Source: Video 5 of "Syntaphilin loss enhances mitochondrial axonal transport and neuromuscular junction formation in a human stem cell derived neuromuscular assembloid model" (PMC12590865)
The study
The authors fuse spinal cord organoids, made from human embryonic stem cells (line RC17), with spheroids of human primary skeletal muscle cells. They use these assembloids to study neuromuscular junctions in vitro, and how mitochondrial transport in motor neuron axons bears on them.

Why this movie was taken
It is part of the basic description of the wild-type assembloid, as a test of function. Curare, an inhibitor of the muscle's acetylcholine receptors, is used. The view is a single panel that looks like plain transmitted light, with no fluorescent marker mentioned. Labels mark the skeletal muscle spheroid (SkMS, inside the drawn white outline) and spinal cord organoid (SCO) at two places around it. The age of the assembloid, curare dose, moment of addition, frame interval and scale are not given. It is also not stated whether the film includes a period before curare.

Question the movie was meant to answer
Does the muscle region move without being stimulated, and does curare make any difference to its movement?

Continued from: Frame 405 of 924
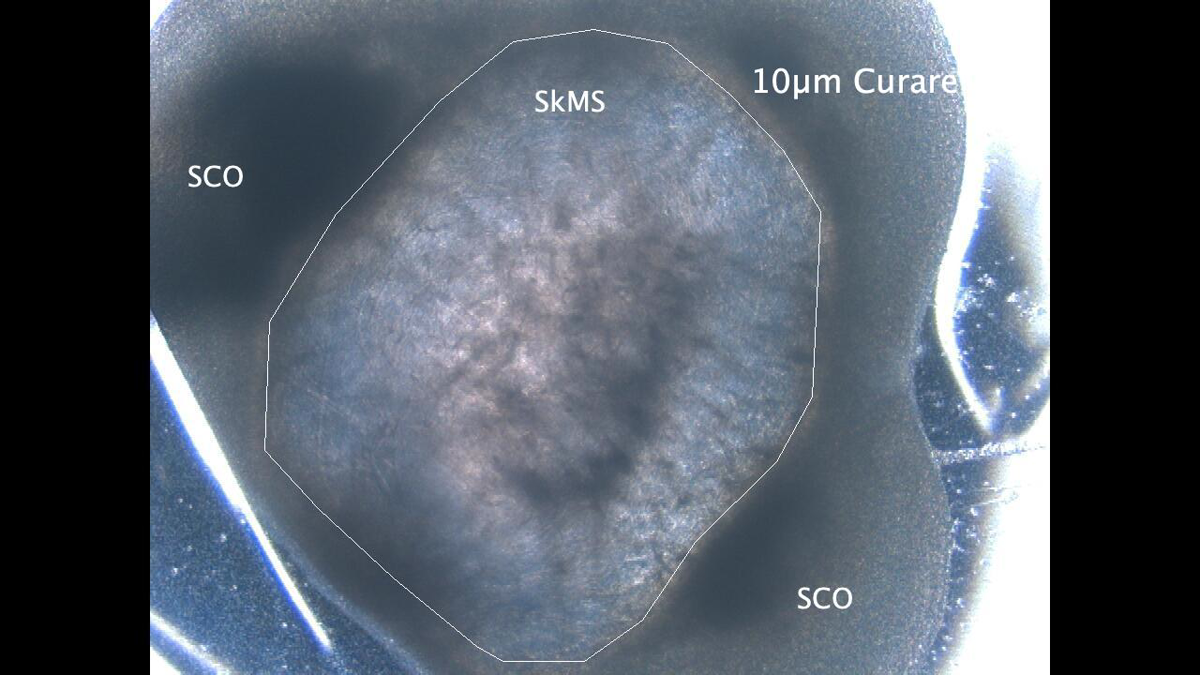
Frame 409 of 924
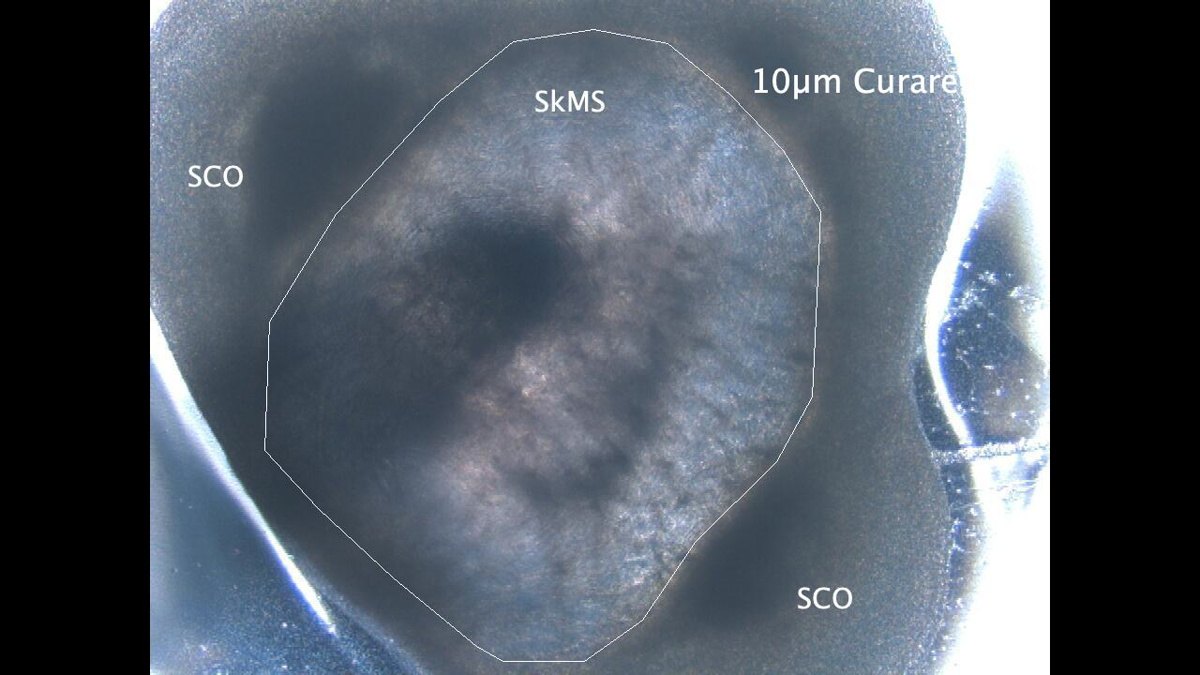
The assembloid is probably still being dosed or mixed, because the pipette shadow, a rounded dark end with a paler centre, abruptly covers the active muscle flank again and then barely moves. As it arrives, the outer part of the dark patch over the neighbouring spinal cord tissue clears, which confirms that this part was pipette shadow rather than dense tissue.

Just before the shadow returns, the fine streaks near the muscle border stay recognisable, but the light through the flank keeps changing with the liquid surface. Neither a twitch nor a true pause can be read from it, and curare may still be spreading. The visible part of the core, the opposite flank and the spinal cord outline hold their places. The myotubes under the shadow cannot be judged until it leaves.

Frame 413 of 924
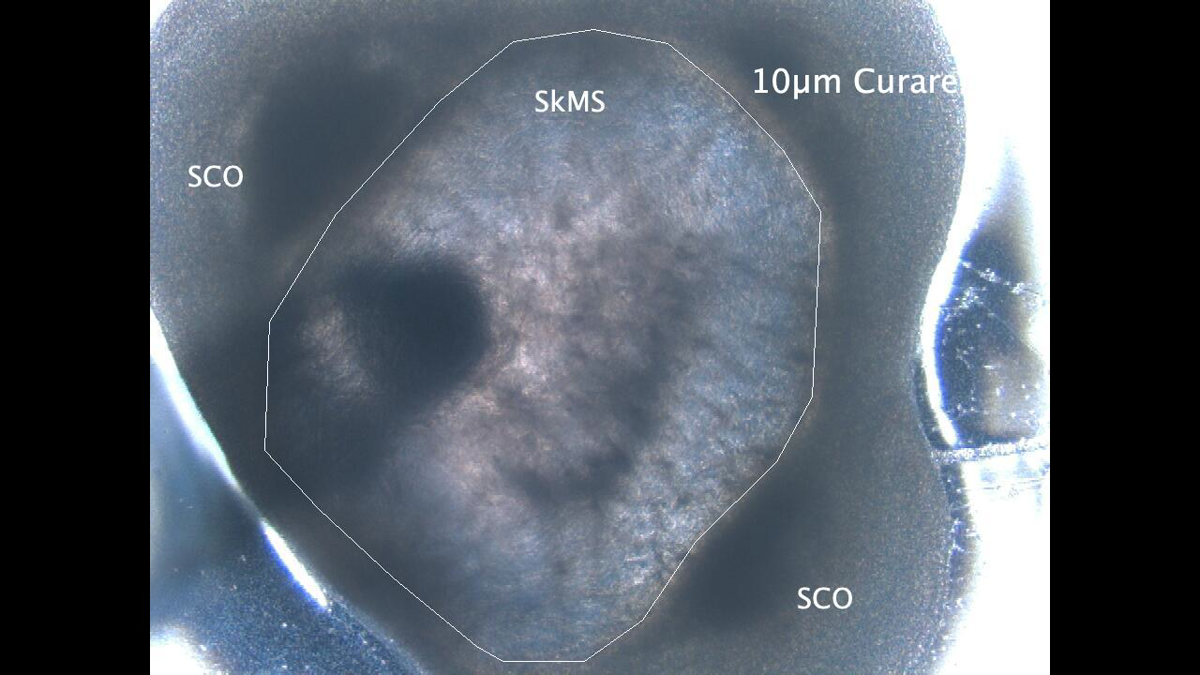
The assembloid is still being dosed or mixed, so curare is probably still spreading and no response to it can be read yet. The pipette shadow slides outward from beside the core toward the spinal cord rim, mostly in one quick step midway. The bright liquid edge along that rim shortens and partly breaks up in the same step, so the liquid surface is shifting with the pipette. That could mean fluid is being expelled, or only that the tip is dragging the surface.

The shadow uncovers mottled muscle next to the core, and fine streaks show through its paler centre near the border. These myotubes look newly patterned mainly because the light reaching them has changed, so I would not call it contraction. The irregular dark core, opposite flank and spinal cord outline keep their places, so neither a large twitch nor a visible push from the fluid occurs. Stirring should speed delivery to surface cells more than to deep receptors.

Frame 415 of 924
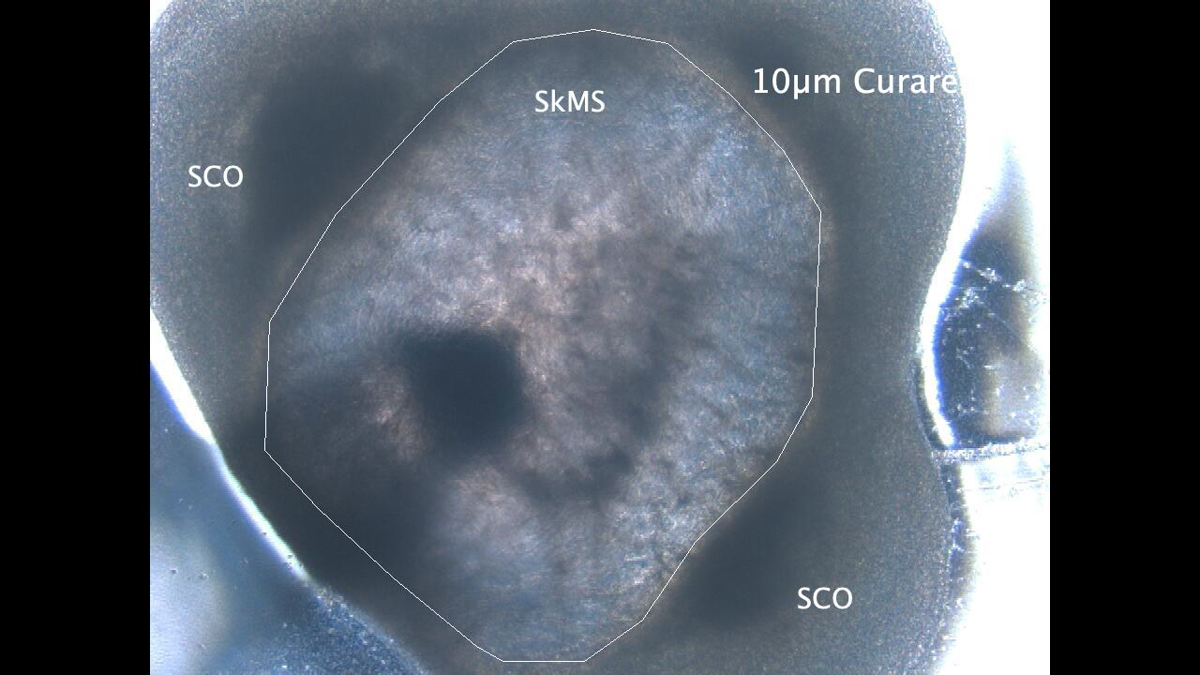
The assembloid is still being dosed or mixed, and its muscle shows no contraction separable from that handling. The pipette shadow has moved along the flank and back inward, so its dark end now lies closer to the core. The liquid edge along the spinal cord rim, which had broken up, has rejoined into a nearly continuous bright line, so the surface is again shifting with the pipette. Whether the tip is expelling curare, stirring or only dragging the meniscus cannot be told.

Where the shadow has left, the flank's outer muscle and the neighbouring spinal cord tissue look paler, and fine oblique streaks, probably myotube bundles, reappear near the border. Their return fits restored light better than a twitch. The core's visible part, the opposite flank and the spinal cord lobes hold still, so the tissue resists the flow. Receptor block remains unreadable until the pipette leaves.

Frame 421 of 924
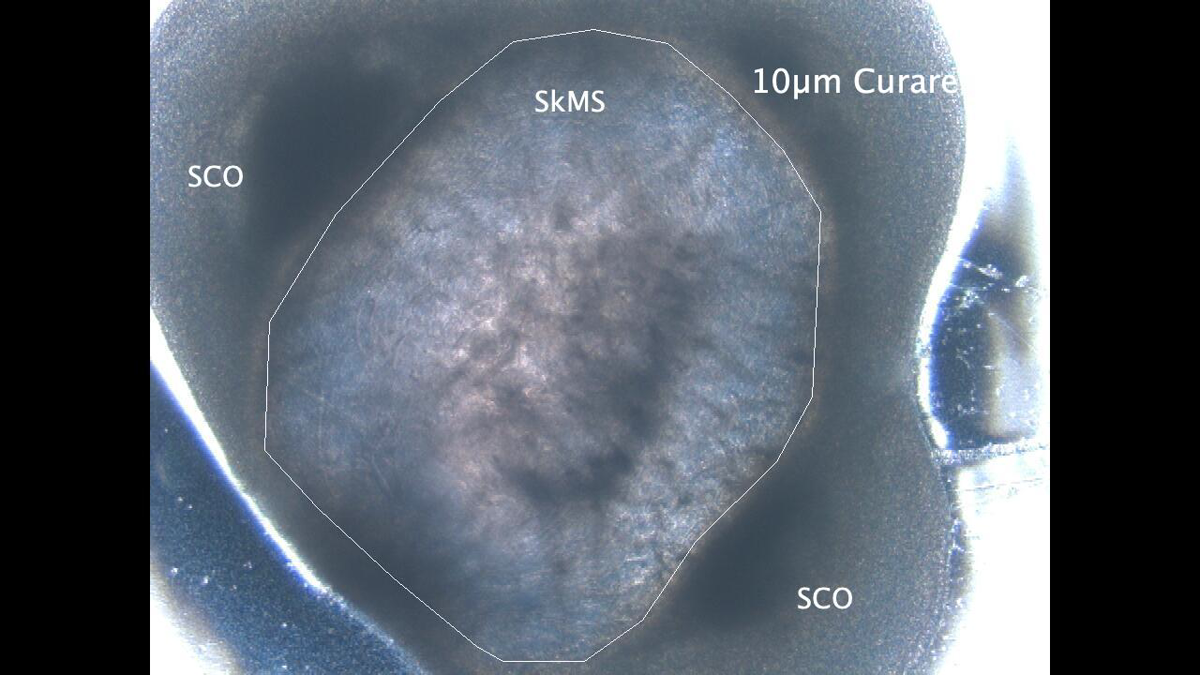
The assembloid is probably left with curare in its medium now, as the handling seems to pause and the previously active flank is uncovered again. The pipette shadow slides outward from beside the core and is then gone from the muscle, while the liquid edge along the spinal cord rim becomes a thicker, unbroken bright line. The tip could have merely drawn aside, as it did before.

In the uncovered flank, straight streaks near the border and curved lines deeper in are visible together, probably myotube bundles at different depths. Before the drug, one set tended to fade as the other appeared, but their reappearance here follows the returning light, so it is not evidence of a twitch. Once clear, the flank changes only slightly over a few frames, far too briefly to show block.

The core, opposite flank and spinal cord lobes hold still. Curare is probably still diffusing inward, so sustained quiet or renewed shifting will be the real test.

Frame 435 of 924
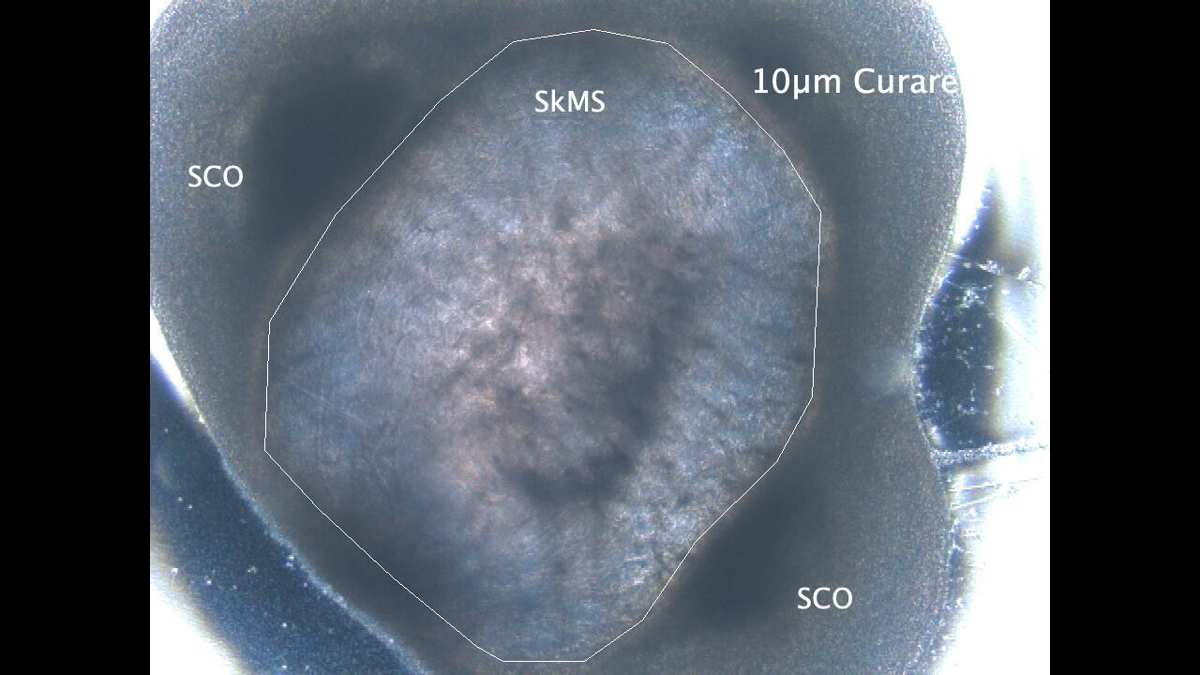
The muscle flank is still moving although curare has been added, so receptor block is probably not yet complete there. The streaks near the border and the mottling across the flank keep shifting from view to view. They change much more than the core or the muscle on other sides, in the same part of the spheroid that twitched before the drug. With no pipette shadow over the flank, handling is a less likely cause. The relaxing liquid surface makes the whole muscle flicker a little, but it would not by itself single out this flank.

The bright liquid edges shrink steadily on both sides, from broad bands to thin, broken lines along the spinal cord tissue. This looks like a disturbed meniscus settling, so delivery to the deeper receptors should now rely more on diffusion than on stirring. Myotubes that receive acetylcholine can go on twitching until enough of their receptors are occupied.

The core and spinal cord lobes hold their places. So short a stretch cannot show whether the activity is weakening.

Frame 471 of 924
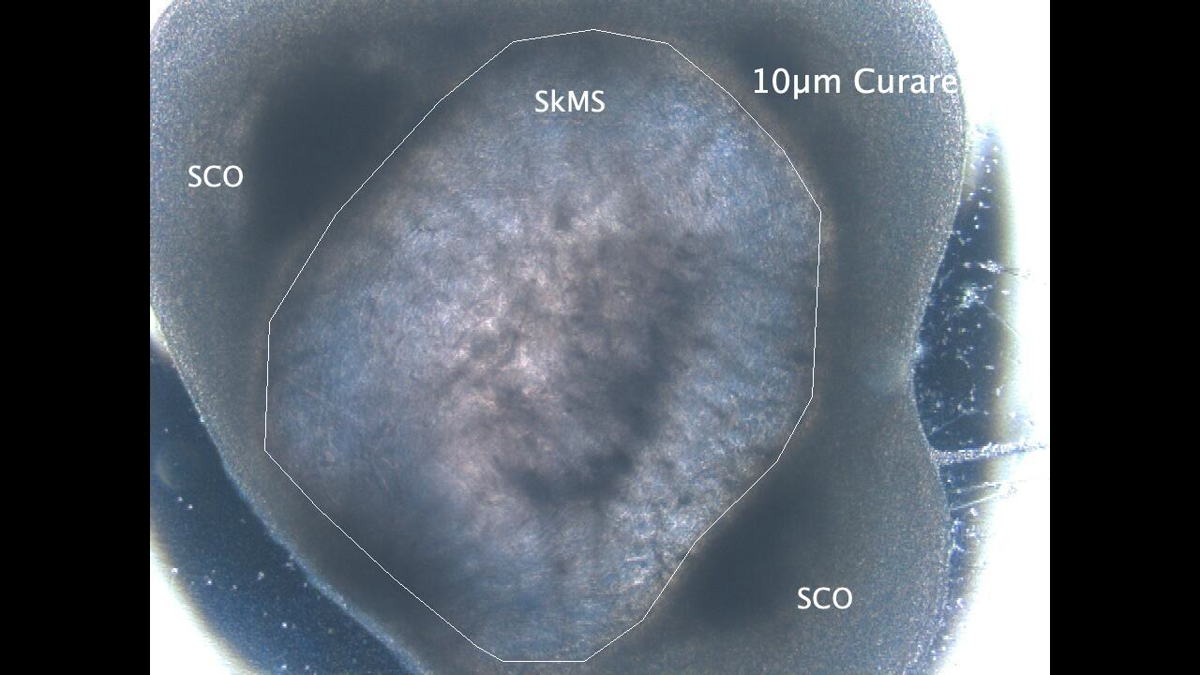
The muscle continues to move in curare-containing medium, and the flank has not fallen quiet. Its activity keeps the pattern it had before the drug, running from the border streaks toward the core, and the small patch in the opposite flank still flickers. Near the core, however, the strongest jerks are now rarer and only about half as large as before. This is what would be expected if receptors on some myotubes are beginning to be blocked while others still respond. It is only a hint, because the settling liquid still changes the light over the whole muscle.

The bright liquid edges keep retreating from the spinal cord tissue, and the darker zone beside the notch between its lobes widens outward, mostly in the first half. Curare should therefore be reaching deeper myotubes increasingly by diffusion.

The bulk of the core and the spinal cord tissue hold still, as at baseline. Movement this long after the label appeared does not yet show resistance to curare, since the drug may still be on its way to the receptors.

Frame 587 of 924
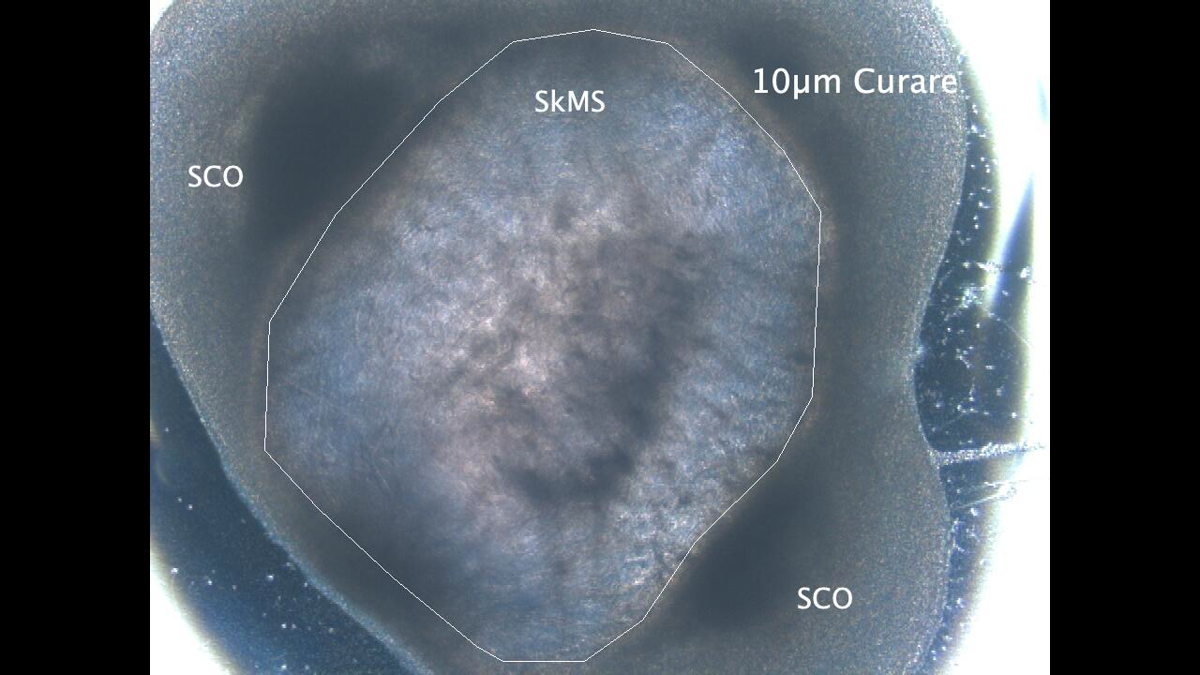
Most of the muscle flank stops twitching in this interval, as expected once curare has occupied enough nicotinic receptors. It is still moving at the start. Then, over about 15 frames near frame 490 to 505, roughly 100 frames after the curare label appeared, the broad area between the border and the core falls to the level of inactive tissue and stays there. As the movement ends, the muscle's margins ease outward by about a tenth of a percent of its width. This may be a slight release of tension, or an effect of the settling liquid.

The delay suits a drug that must diffuse through dense tissue. It makes loss of acetylcholine drive from motor axons a better explanation than an immediate effect of handling.

The block is not complete. A small patch in the opposite flank twitches about seven more times, and the border streaks, still for most of the interval, jerk again near its end. These myotubes may be firing on their own, or their receptors may be only partly blocked, since enough acetylcholine can outcompete curare. Their continued, sharp movement also shows that the view has not simply blurred.

The liquid edge retreats further. The bulk of the core and the spinal cord tissue remain in place.

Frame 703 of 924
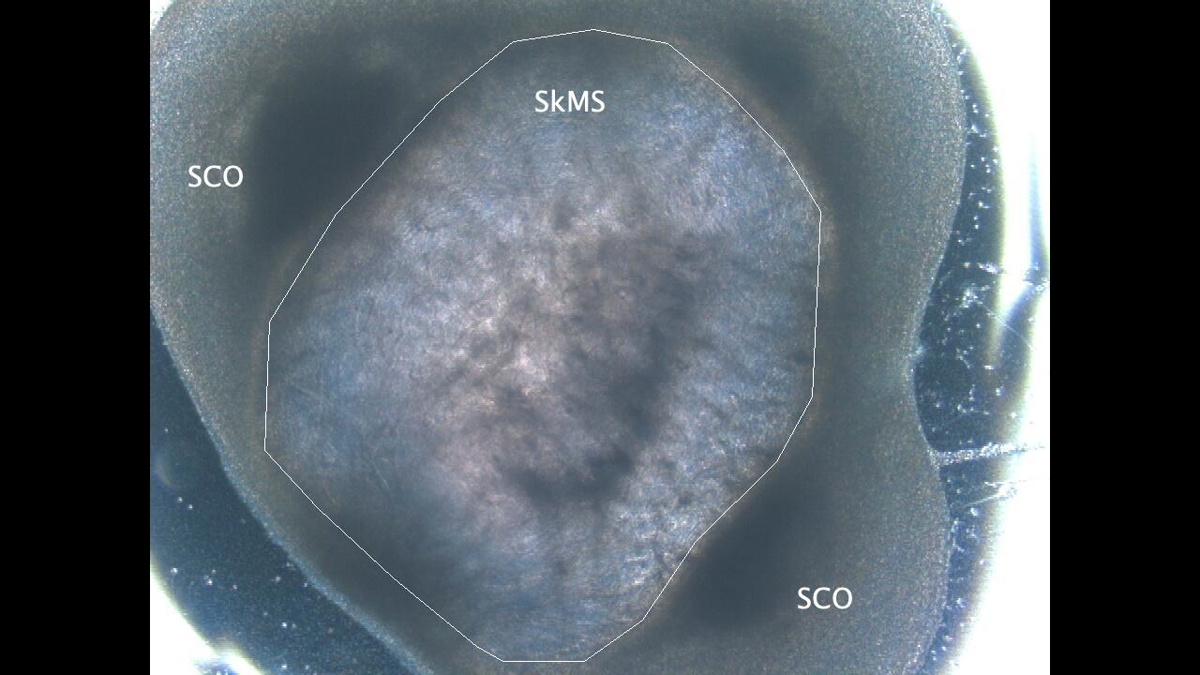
The broad muscle flank stays silent with curare presumably still in the medium, but one small group of myotubes keeps twitching. The fine straight streaks near the border jerk and recover about five times, each for a few frames, much as they did before the drug. Tissue beside the core, which twitched repeatedly at baseline, shows no comparable event. The small patch in the opposite flank moves only about twice.

A lasting loss of acetylcholine drive to most of the flank therefore becomes more likely. The border group needs another account: it may be excited without nerve, or its synapses may release enough acetylcholine to work despite partial block. In other human nerve-muscle co-cultures, tubocurarine stopped contractions completely in some cultures and left some in others (PMC7909653).

The curare label disappears early on, but no pipette returns over the tissue, so this is probably just the caption ending rather than washout. The bright liquid edge beyond the outer spinal cord lobes changes shape gradually around that time, with no jump in the tissue that would suggest a cut. The bulk of the core and the spinal cord tissue hold still, and reversal remains untested.

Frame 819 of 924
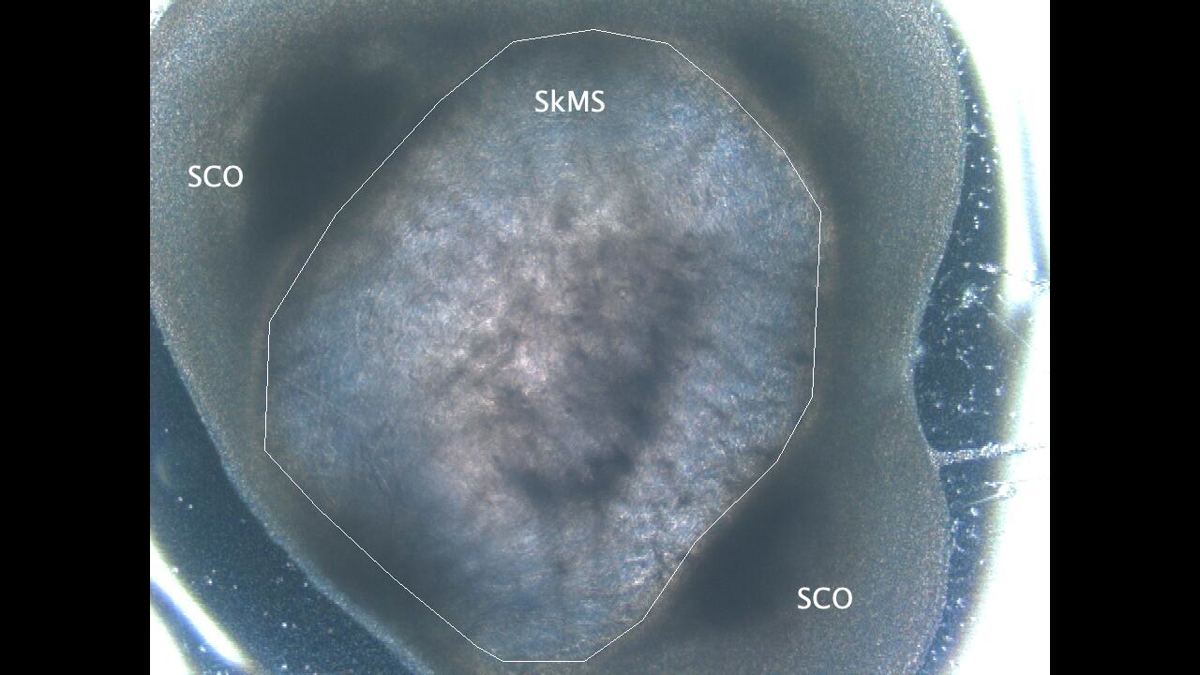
Most of the flank remains silent, while the border myotubes go on twitching in curare-containing medium. The fine straight streaks near the border jerk about seven times, as often and as far as in some stretches before the drug, and the small patch in the opposite flank twitches about twice. Tissue beside the core and through the middle of the flank stays at the level of inactive muscle.

The surviving twitches show that at least some myotubes keep excitable membranes and working contractile machinery, so the silence elsewhere is not a general loss of muscle function or a failure of the view. Selective silencing fits loss of cholinergic drive to most of the flank. It leaves open whether the border group is driven by its own excitability or by synapses that curare blocks only in part. Whether the silenced myotubes themselves could still contract is untested without direct stimulation.

A dark band opens within the bright liquid edge beyond the smooth spinal cord rim, while the tissue beside it holds still. This is probably further meniscus movement, with no sign of washout. Without a vehicle control or reversal, handling remains an alternative cause of the quiet.

